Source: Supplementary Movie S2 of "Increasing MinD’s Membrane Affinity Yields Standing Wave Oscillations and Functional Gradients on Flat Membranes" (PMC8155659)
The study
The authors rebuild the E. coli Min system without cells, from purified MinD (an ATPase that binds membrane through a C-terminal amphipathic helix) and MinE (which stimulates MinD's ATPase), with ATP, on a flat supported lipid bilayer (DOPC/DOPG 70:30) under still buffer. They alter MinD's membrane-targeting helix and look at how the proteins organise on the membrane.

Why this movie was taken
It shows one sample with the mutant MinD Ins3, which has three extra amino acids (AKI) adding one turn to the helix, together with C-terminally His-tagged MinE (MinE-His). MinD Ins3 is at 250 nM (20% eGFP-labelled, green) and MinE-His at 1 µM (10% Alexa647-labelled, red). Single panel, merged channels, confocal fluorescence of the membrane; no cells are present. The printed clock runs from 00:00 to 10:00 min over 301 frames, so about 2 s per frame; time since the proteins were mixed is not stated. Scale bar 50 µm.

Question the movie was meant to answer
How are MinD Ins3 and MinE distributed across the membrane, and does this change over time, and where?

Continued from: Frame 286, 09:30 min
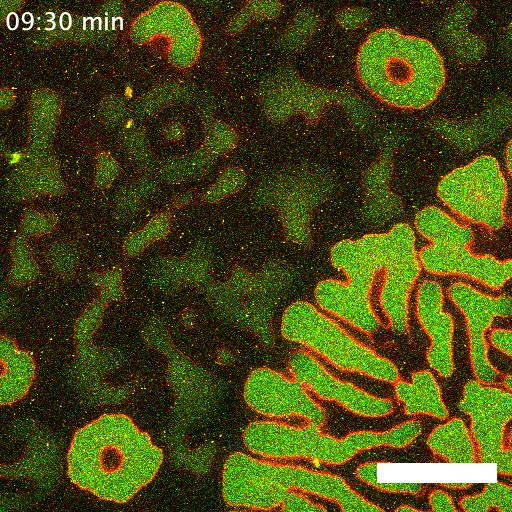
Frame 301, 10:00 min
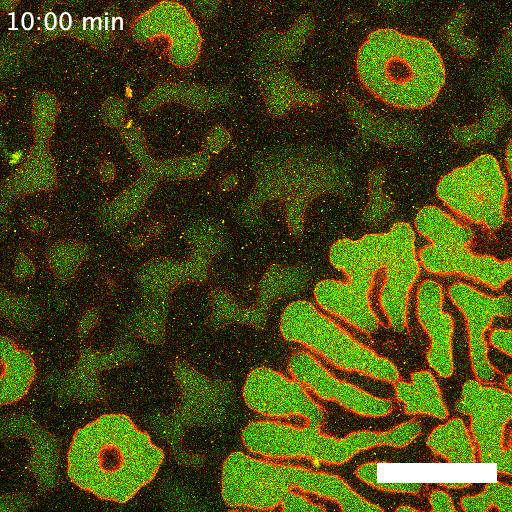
The weak MinD pattern now shows removal starting inside a patch. In the diffuse MinD beside the lobed domain, a small MinE-lined hole opens by about 09:40, widens, and breaks through the edge by 09:50, leaving a MinE-edged V. So MinE need not work inward from an outer rim; a local excess of MinE, or a chance loss of MinD, probably seeded the hole. The dense discs also have MinE-lined holes, but these have taken ten minutes to widen by about 3 µm, which fits slower net loss of packed Ins3.

The target completes its exchange: its central patch fades by about 09:50, while the ring opens, gains MinE borders and narrows into a branched band. The nearby bars dwindle to MinE-rich traces, and diffuse MinD curves around the clearing where two small remnants had vanished.

A soft-edged weak patch about 15 µm wide now occupies the lost small disc's site, so membrane once under dense MinD has joined the weak pattern. Over ten minutes both states persist: large MinE-bordered domains that slowly gain or lose area, and a weaker pattern in which patch and gap swap about every 75–80 s.

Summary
MinD Ins3 binds the bilayer and probably recruits more MinD. MinE gathers at MinD edges, where it probably triggers release, and released MinD can rebind elsewhere after nucleotide exchange. Two states coexist throughout. In the weak pattern, diffuse MinD fills gaps, gains MinE borders about 10 s later, then erodes at about 0.1 µm/s; a MinE haze often outlasts it. Patch and gap swap about every 75–80 s, so the pattern returns after about 2.5 min, as in a standing wave. The target near 09:40 repeats ones near 04:38 and 07:10 at the same site.

The dense domains change over minutes. From 00:00 to 10:00, outer lobes advance about 5–11 µm, the lower disc widens from about 34 to 40 µm and becomes faceted, and clefts and disc holes widen. The small solid disc shrinks throughout and is gone by about 08:15; a weak patch later occupies its site. The upper disc beside the weak pattern has its wall thinned from about 10 to 4 µm before it opens around 05:28–05:46, and its C keeps losing MinD to the end.

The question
MinD Ins3 fills dense domains and weaker patches; MinE is concentrated along their edges, including internal holes and clefts, and is faint on young patches. The distribution changes everywhere, on two timescales. Weak patches alternate with gaps (09:30 to 10:00), while dense domains change over minutes: lobes advance outward as inner clefts and holes widen (00:00, 05:16, 10:00), the small disc is lost (07:22, 08:24), and the upper disc opens (05:16, 05:48, 07:22).

The movie answers where and when clearly for this field. It only partly explains why: it shows neither molecular exchange, nor mixing history, nor a wild-type control, so the helix's role remains untested here. Elsewhere, quasi-stationary Min patterns were found to exchange proteins constantly, and two pattern types could coexist after uniform mixing (PMC6803595), so slow outlines need not mean immobile MinD.

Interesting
1. Dense domains gain MinD outside while losing it inside. Outer lobes advance as clefts widen, and one upper lobe separates by about 07:04. MinE lines both borders, so its presence alone does not set direction; retained MinE or local MinD supply might. The MinE signal at dense borders and on bare membrane also rises by about 20–25% while MinD hardly changes; this could be MinE accumulating or an imaging effect. Test with FRAP and single-molecule dwell times at both borders, and MinE titration.

2. Size alone does not decide a disc's fate. The smallest shrinks faster as it gets smaller and vanishes, which fits a critical size, but of three discs that all began near 30–35 µm, one grows, one keeps its outline as its hole widens, and one opens and loses over a third of its area. Hole position and neighbours may matter. Few discs are visible. Test by tracking many discs, or confining MinD on membrane patches of set sizes.

3. The lower disc changes from round to faceted as it grows, and the upper disc's hole becomes a notch after its wall thins from both faces. Lobes and clefts could arise by these routes, through a growth instability and hole breakthrough. I am moderately confident in the shapes, less in this origin. Test by imaging from mixing onward, with and without buffer flow.

